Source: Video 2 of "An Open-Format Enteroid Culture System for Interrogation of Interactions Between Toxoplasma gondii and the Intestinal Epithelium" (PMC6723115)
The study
The authors develop ways of infecting mouse small-intestinal enteroids (3D epithelial cultures around a central lumen) with the parasite T. gondii, and examine how parasite and epithelium interact.

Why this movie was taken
It belongs to the live two-photon imaging of infection with a Cre-secreting parasite. Enteroids from ROSA mT/mG mice carry membrane tdTomato (red) in all cells; cells exposed to Cre switch to membrane eGFP (green). The parasites (Pru-tdTom-Cre) release a toxofilin-Cre fusion into host cells and also express tdTomato, so they are red too; the authors tell them from host red by shape and higher brightness. Single panel. The methods describe mixing enteroids with parasites for 1 h, plating in Matrigel, then taking z-stacks every 2 min for 50 min, but the printed clock runs to about 65 min (about 24 distinct frames, so roughly 2.8 min apart). Time after infection is not stated. Scale bar 10 µm.

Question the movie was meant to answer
What happens over about an hour to the green, Cre-exposed epithelial cells and the parasites in a living enteroid?

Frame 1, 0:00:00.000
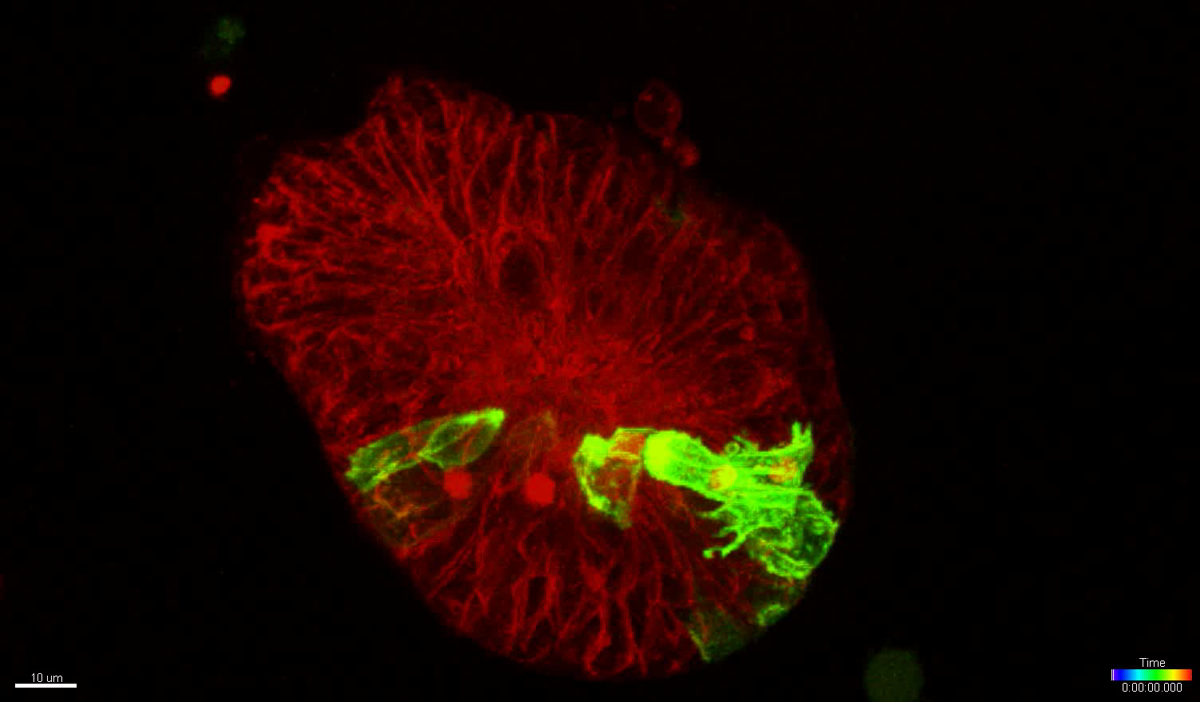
This enteroid is a closed ball of mouse small-intestinal epithelium. Its tdTomato-labelled membranes outline tall columnar cells that converge on the centre, where their apical ends should surround a narrow or collapsed lumen, while their bases face the Matrigel. Toxoplasma normally discharges rhoptry proteins into a host cell around the time of invasion. Here toxofilin-Cre travels with them, so a recombined cell stops making membrane tdTomato and starts making membrane eGFP. The switch is heritable and marks past Cre exposure, not current infection: in other work, some cells are injected without being invaded, and daughters inherit the label (PMC3406079). The movie asks how marked cells and parasites behave over the next hour.

Several cells have already recombined. Because eGFP takes hours to accumulate, Cre delivery probably long preceded this frame. A cell beside the far marked pair is much dimmer and keeps tdTomato, which fits slow turnover of old protein and perhaps more recent switching. The brightest cell or cluster has a swollen end toward the centre and branching processes among its neighbours near the base, unlike a smooth columnar cell. Five compact, tdTomato-bright bodies, about 4-6 µm across, are probably parasites or small vacuoles. One lies at the inner end of the dim cell, one among unswitched cells, and two overlap the brightest cluster. The fifth, in the marked cell nearest the centre, already has about four lobes, as a small rosette of parasites would. A projected z-stack cannot prove which of them are inside the cells they overlap.

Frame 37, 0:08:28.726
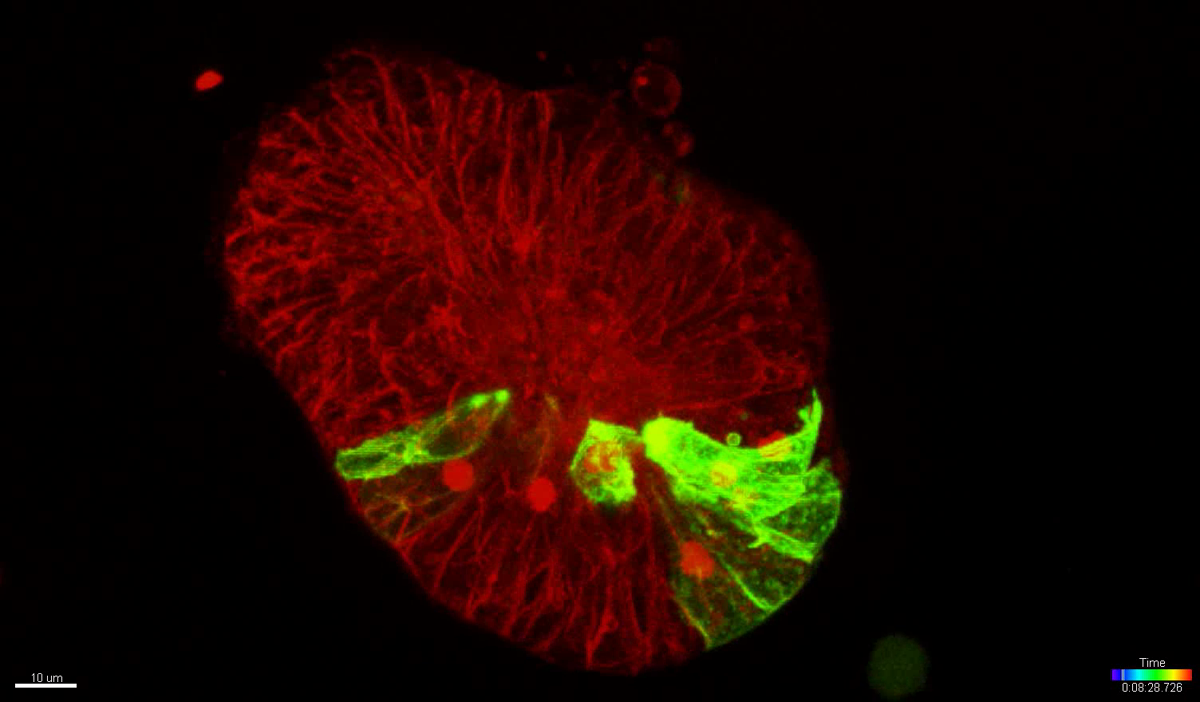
The marked epithelial cells are changing shape within minutes while most of the parasites stay put. The eGFP cell nearest the centre is the most active: it goes from open and angular to lobed, then rounded with a notch, then polygonal, without clearly leaving the layer. This suggests actomyosin remodelling and weakened or shifting contacts, perhaps in a stressed cell, but not extrusion so far. Its brighter neighbour's branched edge now looks like a broader, folded sheet, so some of the earlier "processes" may have been partly imaged lateral membrane. A small eGFP-lined ring persists beside it, probably a bleb or shed vesicle.

Of the two tdTomato-bright bodies over that brightest cell, one holds its place while the other shifts about 4 µm toward the cell's flank and by 8 minutes starts to show past the eGFP edge. It may therefore lie in an overlapping neighbour rather than inside this cell. Weakly marked columnar cells, with a lobed tdTomato-bright body among them, appear within six minutes. That is too fast for new eGFP synthesis or parasite replication, so tissue or focus shift probably revealed them. The two isolated bodies move less than 2 µm, whereas free Toxoplasma in Matrigel averages about 0.6 µm per second (PMC3906025), which favours parasites lodged inside host cells.

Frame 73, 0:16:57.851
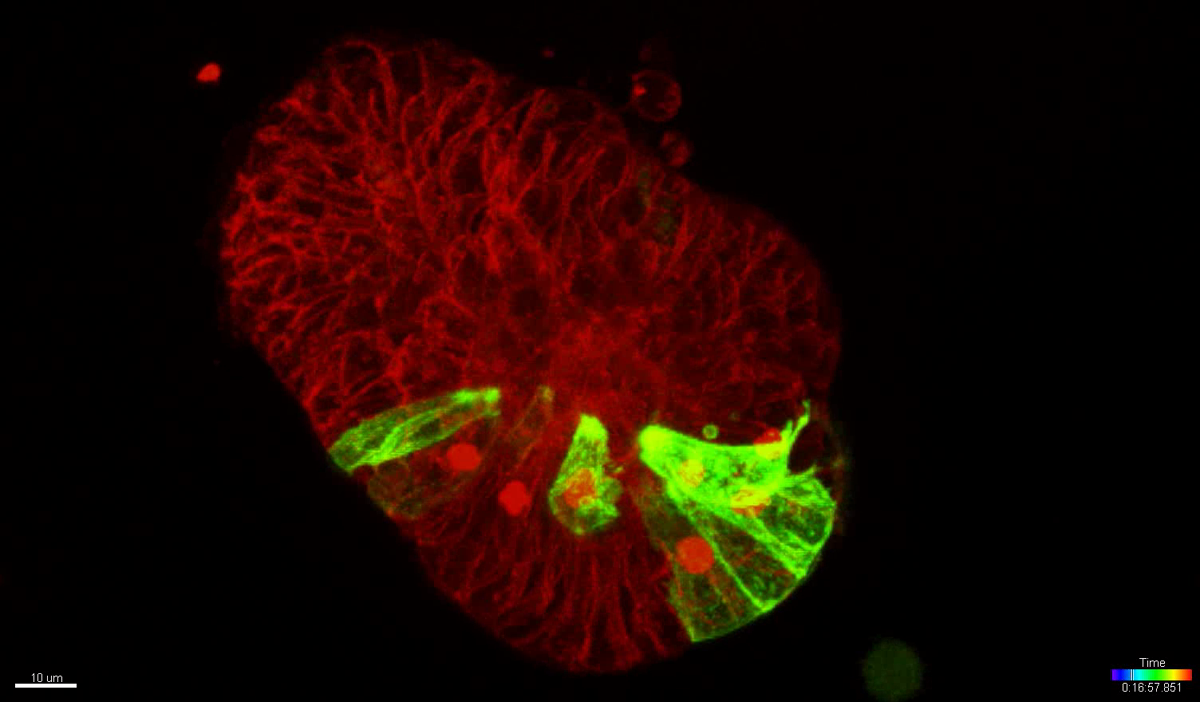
The eGFP cell nearest the centre is re-extending along the apical-basal axis, so its earlier rounding was reversible and does not point to extrusion. It lengthens steadily from about 15 to 20 µm, with a narrow end toward the lumen and a broad base. As it does, it pulls away from its brighter neighbour, and the side facing the gap stays ruffled, suggesting actin-driven protrusion where contact was lost. Tilting of the cell could exaggerate the lengthening. Its lobed tdTomato-bright body travels about 6 µm basally with it, which favours a parasite vacuole inside.

One of the two isolated bodies shifts about 4 µm alongside this cell. At roughly 0.5 µm per minute, that looks like passive carriage by host tissue rather than gliding.

The brightest cell flattens into a smoother sheet and its basal process frays. The tdTomato body at its flank slides out almost entirely from the eGFP outline by 14 minutes, then is half covered again by 17. The cell is still whole, so this is not release from a broken host; the body more likely sits in an overlapping, unmarked neighbour. A second body stays within the sheet and moves toward its luminal end. A third becomes distinct at the border with the next marked cell, probably uncovered rather than newly arrived, since unswitched cells also change from lengthwise to more polygonal profiles as the tissue turns or the focus shifts.

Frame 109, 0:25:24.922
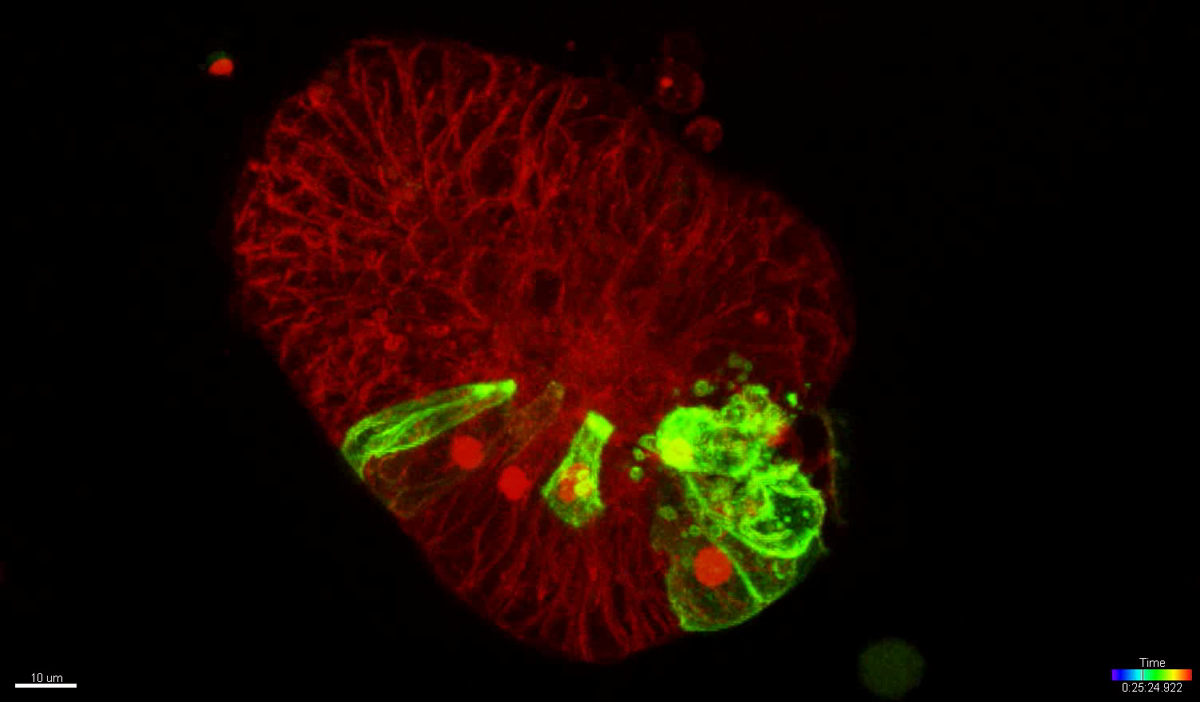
The brightest eGFP cell is breaking down, probably by apoptosis. Within about three minutes its sheet contracts and rounds up and its basal process breaks apart. Its surface then blebs, and by the end ring-shaped, eGFP-lined vesicles lie both toward the centre and among neighbours. Hollow, membrane-bound fragments fit actomyosin-driven blebbing, but without a caspase or permeability marker, pyroptosis or another lytic death remains possible. The fraying noted earlier now looks like early loss of anchorage.

One tdTomato-bright body, about 4 µm across, is carried in the rounding remnant at its luminal end, so the dying cell was probably infected. The flank body stays outside the remnant, beside the debris. Damage extends to the adjoining marked cell, whose straight lateral membranes curl into nested folds as it rounds. The weakly marked cell beside it keeps its large tdTomato body and basal outline, so apparently carrying a parasite does not by itself bring immediate collapse. I see no burst of parasites leaving, which argues against egress as the trigger.

The cell nearest the centre instead smooths its ruffled side and stays columnar. Small eGFP-lined compartments appear beside its tdTomato body, perhaps internalised membrane or engulfed debris. Marked cells farther away hardly change, so the breakdown is local.

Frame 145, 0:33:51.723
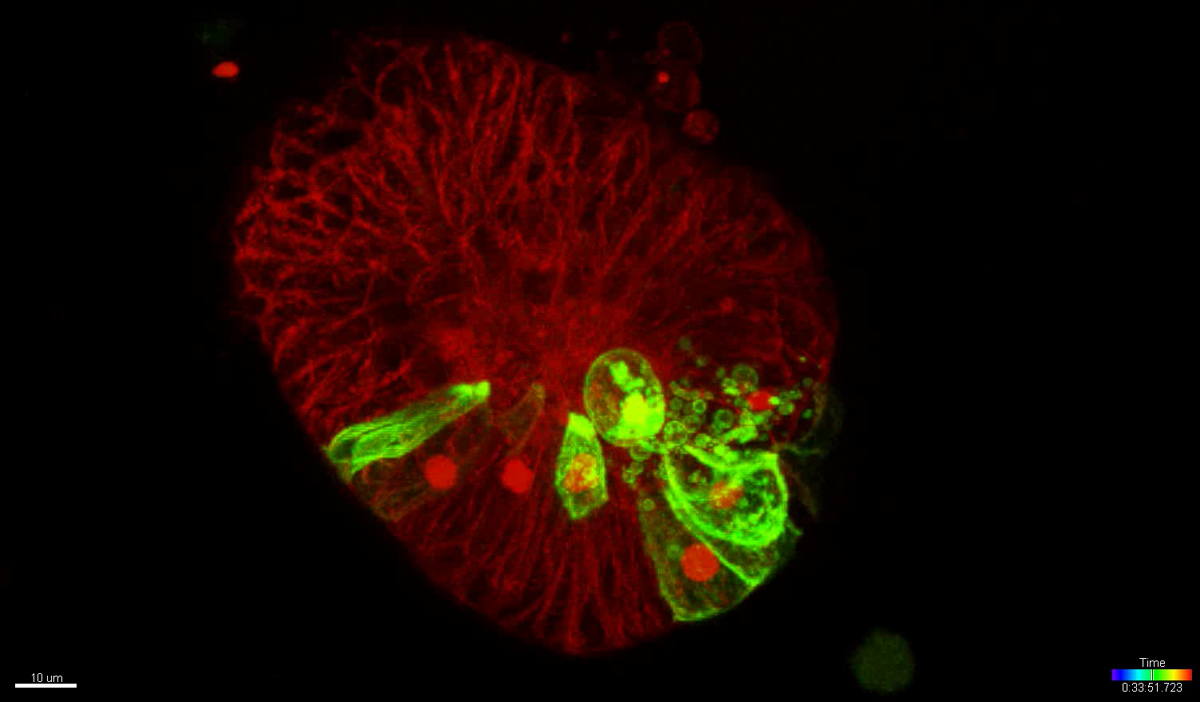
The dying cell now splits into two kinds of remnant. Within about three minutes its lumen-facing end swells into a thin-walled, eGFP-bounded balloon, which becomes a separate oval of about 13 by 15 µm and then hardly grows. Clumped membrane is held inside, and with it a compact tdTomato-bright body about 4 µm across, probably the one seen in the rounding cell, so the parasite or vacuole has gone into the remnant instead of leaving it. The rest of the cell disperses into ring-shaped vesicles, mostly 1-4 µm across. Vesiculation fits apoptosis, but such smooth ballooning suggests water entry and a late lytic phase, so pyroptosis or secondary necrosis gains weight. The balloon's inward position could reflect apical shedding, the normal route for dying enterocytes, although no lumen is resolved.

The flank body, which had already moved beyond this cell's outline, now sits among the vesicles. It moves only with them, so if it is a parasite, it has not visibly glided away.

The adjoining marked cell did not follow: its folds open into a broad wedge around another tdTomato body, so my earlier reading of spreading damage looks more like mostly reversible deformation. The columnar and weakly marked cells also keep their bodies and outlines.

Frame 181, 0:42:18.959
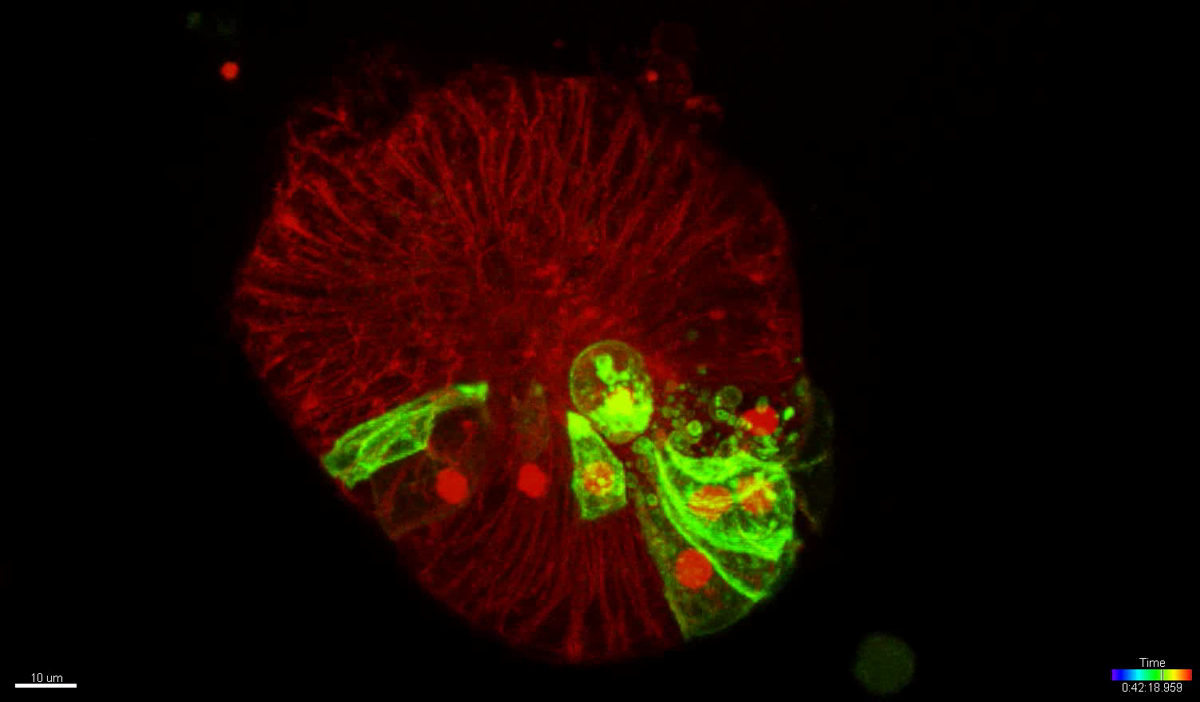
The dead cell has entered a slower phase, with its remnants persisting while the smallest fragments thin out. The eGFP-bounded balloon keeps its size and clumped contents for over eight minutes, so swelling has stopped without rupture, perhaps because osmotic forces have balanced. The ring-shaped vesicles become sparser, through dispersal, loss from the imaged volume or uptake by neighbours, though I see no engulfment. Neighbours have not visibly closed the debris-filled space.

The exposed tdTomato body becomes larger and rounder in profile but drifts only about 3 µm, so if it is a parasite or vacuole, it shows no gliding escape. A second body emerges within the folded eGFP cluster beside the debris over about six minutes. Toxoplasma replication takes hours, so this is probably a body coming into view, as shifting tissue profiles elsewhere suggest. The two may occupy separate overlapping cells. Both survive alongside marked membranes that remain intact, as does the columnar cell's body, so death still has not spread visibly.

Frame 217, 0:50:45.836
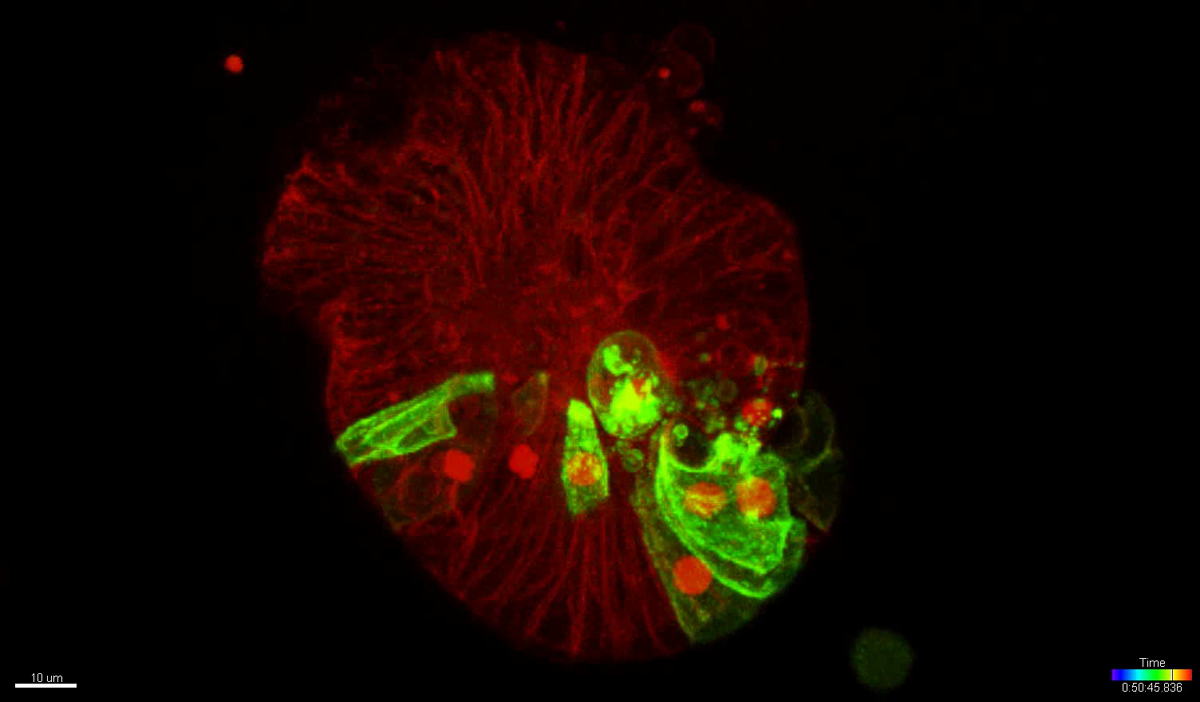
The epithelium itself now deforms, apart from the death site. Its rounded basal outline folds inward beside the far marked cell, mostly within one three-minute step after about 45 minutes, to a depth near 5 µm. A hollow on the other flank, present earlier in the movie and nearly flat by 42 minutes, deepens again. Unswitched cells fan out around these clefts. This could be local contraction or buckling as cell volume is lost, or an early crypt-like fold, but the return of an earlier hollow also fits the enteroid turning through the imaged volume. A round, eGFP-lined bulge on the far marked cell at about 48 minutes is gone three minutes later, so that cell blebs or ruffles briefly without breaking down.

At the debris, the smooth, marked crescent facing it becomes a scalloped edge with a rounded pocket and a bright knob. I suspect ruffling or attempted engulfment, but early blebbing is equally possible. The exposed tdTomato body shrinks in profile and carries eGFP-lined specks, while the balloon keeps its size and its tdTomato body. Dimly marked, rounded cells are now clearer at the basal margin beside the debris, probably coming into the volume.

The two isolated bodies stay lobed, favouring small vacuoles holding several parasites. They and the bodies in the marked cells hold their places, so I see no egress, and the columnar cell is slimmer but intact.

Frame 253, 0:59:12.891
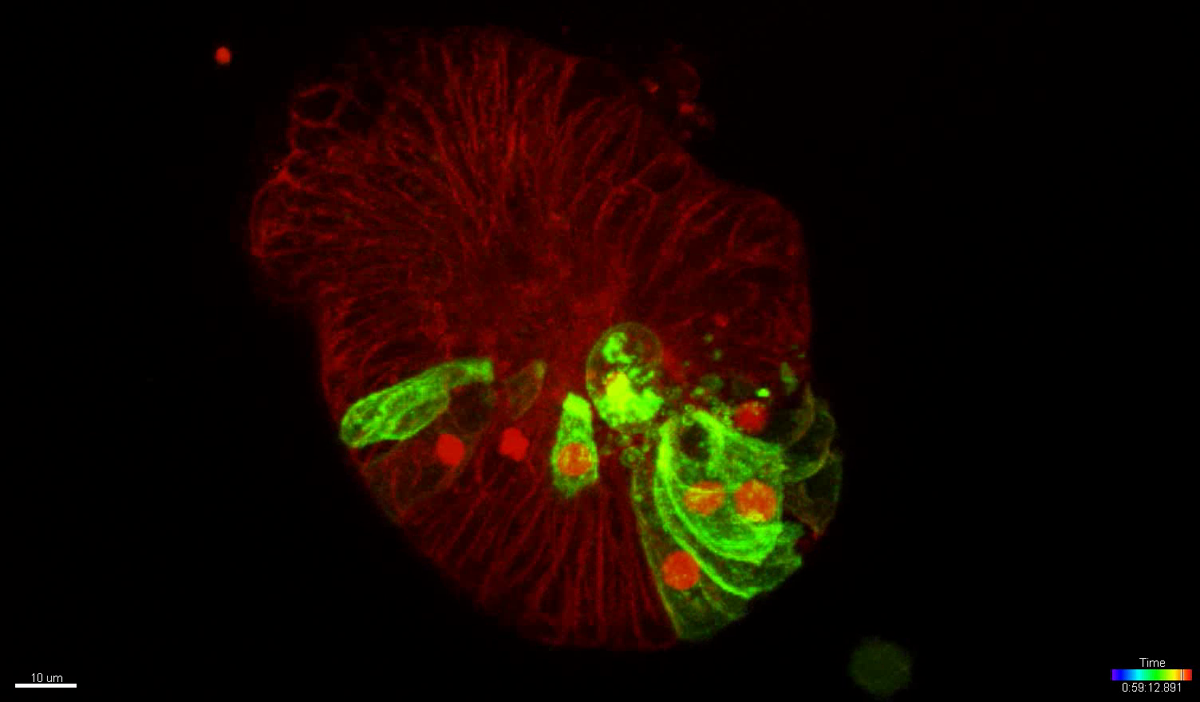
The marked epithelium beside the dead cell is probably closing over part of the debris. Its scalloped edge narrows into a deep pocket that by about 56 minutes looks almost ringed by eGFP membrane and holds an eGFP speck. The bright knob then smooths into a wedge reaching toward the exposed tdTomato body. This coordinated advance favours actin-driven spreading or attempted engulfment over the early blebbing I considered, although sealing and uptake remain unproven; in mice, enterocytes engulfed infected neighbours in newborns but not in adults (PMC10837083). A fold seen edge-on could look similar.

The balloon begins to fail. Its rim on the debris-facing side grows faint and by 59 minutes is hard to follow, while the clumped membrane inside becomes ragged; the opposite rim stays smooth. Loss of part of the rim from the imaged volume could contribute.

The basal ends of the overlapping marked cells separate into stepped tips, and the far marked cell becomes smoother and rounder between about 53 and 56 minutes. Both could reflect local relaxation or tilting, as could the rounded outlines of unswitched cells by the cleft, which deepens to about 6 µm by 56 minutes and then begins to open.

The exposed body changes profile from step to step, between about 3 and 4.5 µm, which points to shifting overlap or focus. The other bodies move only with the tissue, so there is still no visible egress or spreading death.

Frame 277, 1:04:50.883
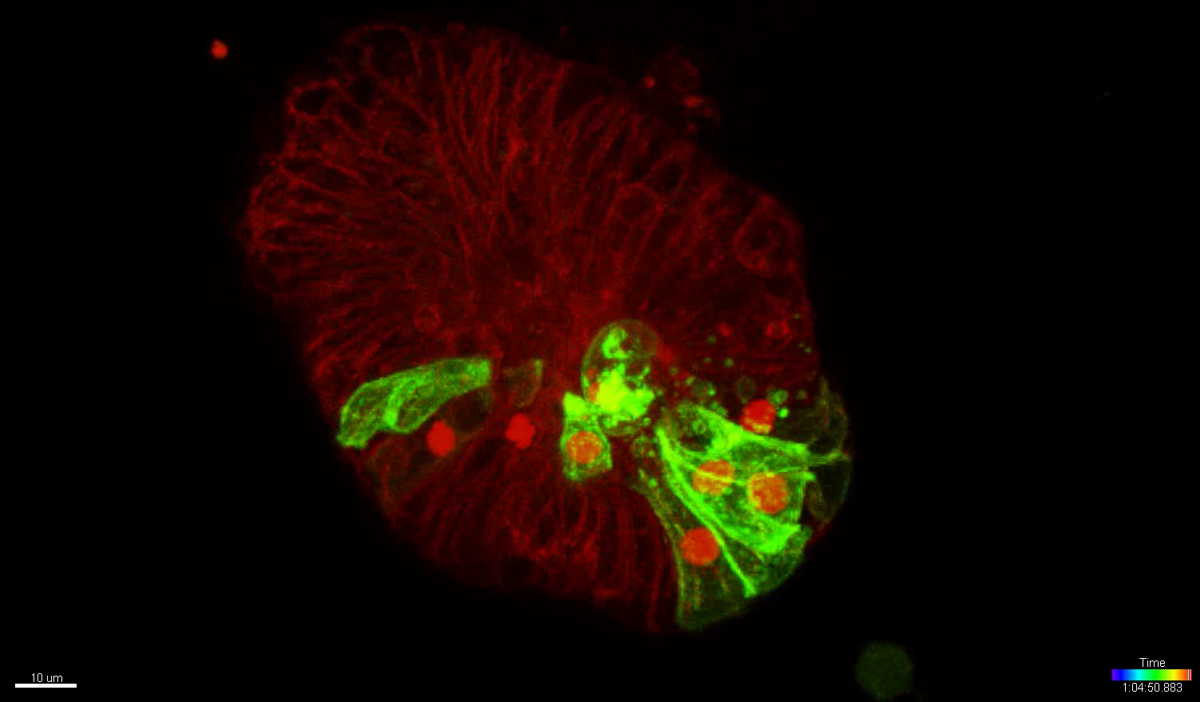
The dead cell's balloon has probably opened, while the marked epithelium beside it straightens under tension or by tilting. By 62 minutes the balloon's debris-facing wall is no longer visible; the remaining rim curls inward like a cap and ragged eGFP membrane extends through the gap. That fits late rupture or collapse, though tilting out of the volume could remove part of the wall. Its tdTomato body stays in the clump with an uneven outline, and no parasite is seen leaving.

The neighbours' nested, curved membranes become nearly straight lines fanning from a narrow lumen-facing end toward the base, carrying their three tdTomato bodies along. The debris-facing pocket rounds up by about 62 minutes, then loses its clear rim and appears filled with small eGFP-lined vesicles. These may be debris being gathered or simply overlapping it, so uptake remains unproven.

The clefts in the enteroid's basal outline become shallower, which weakens my crypt-like fold idea and favours reversible buckling or tissue turning. The columnar cell shortens and widens slightly beside the balloon but stays intact. The exposed body is large and round again.

One isolated body still shows about four lobes, fitting a small rosette of parasites made by earlier divisions; none of the well-resolved bodies has grown steadily over the hour. One strongly marked cell broke down while its body-bearing neighbours deformed but survived, so Cre exposure or apparent infection does not by itself mean rapid death.

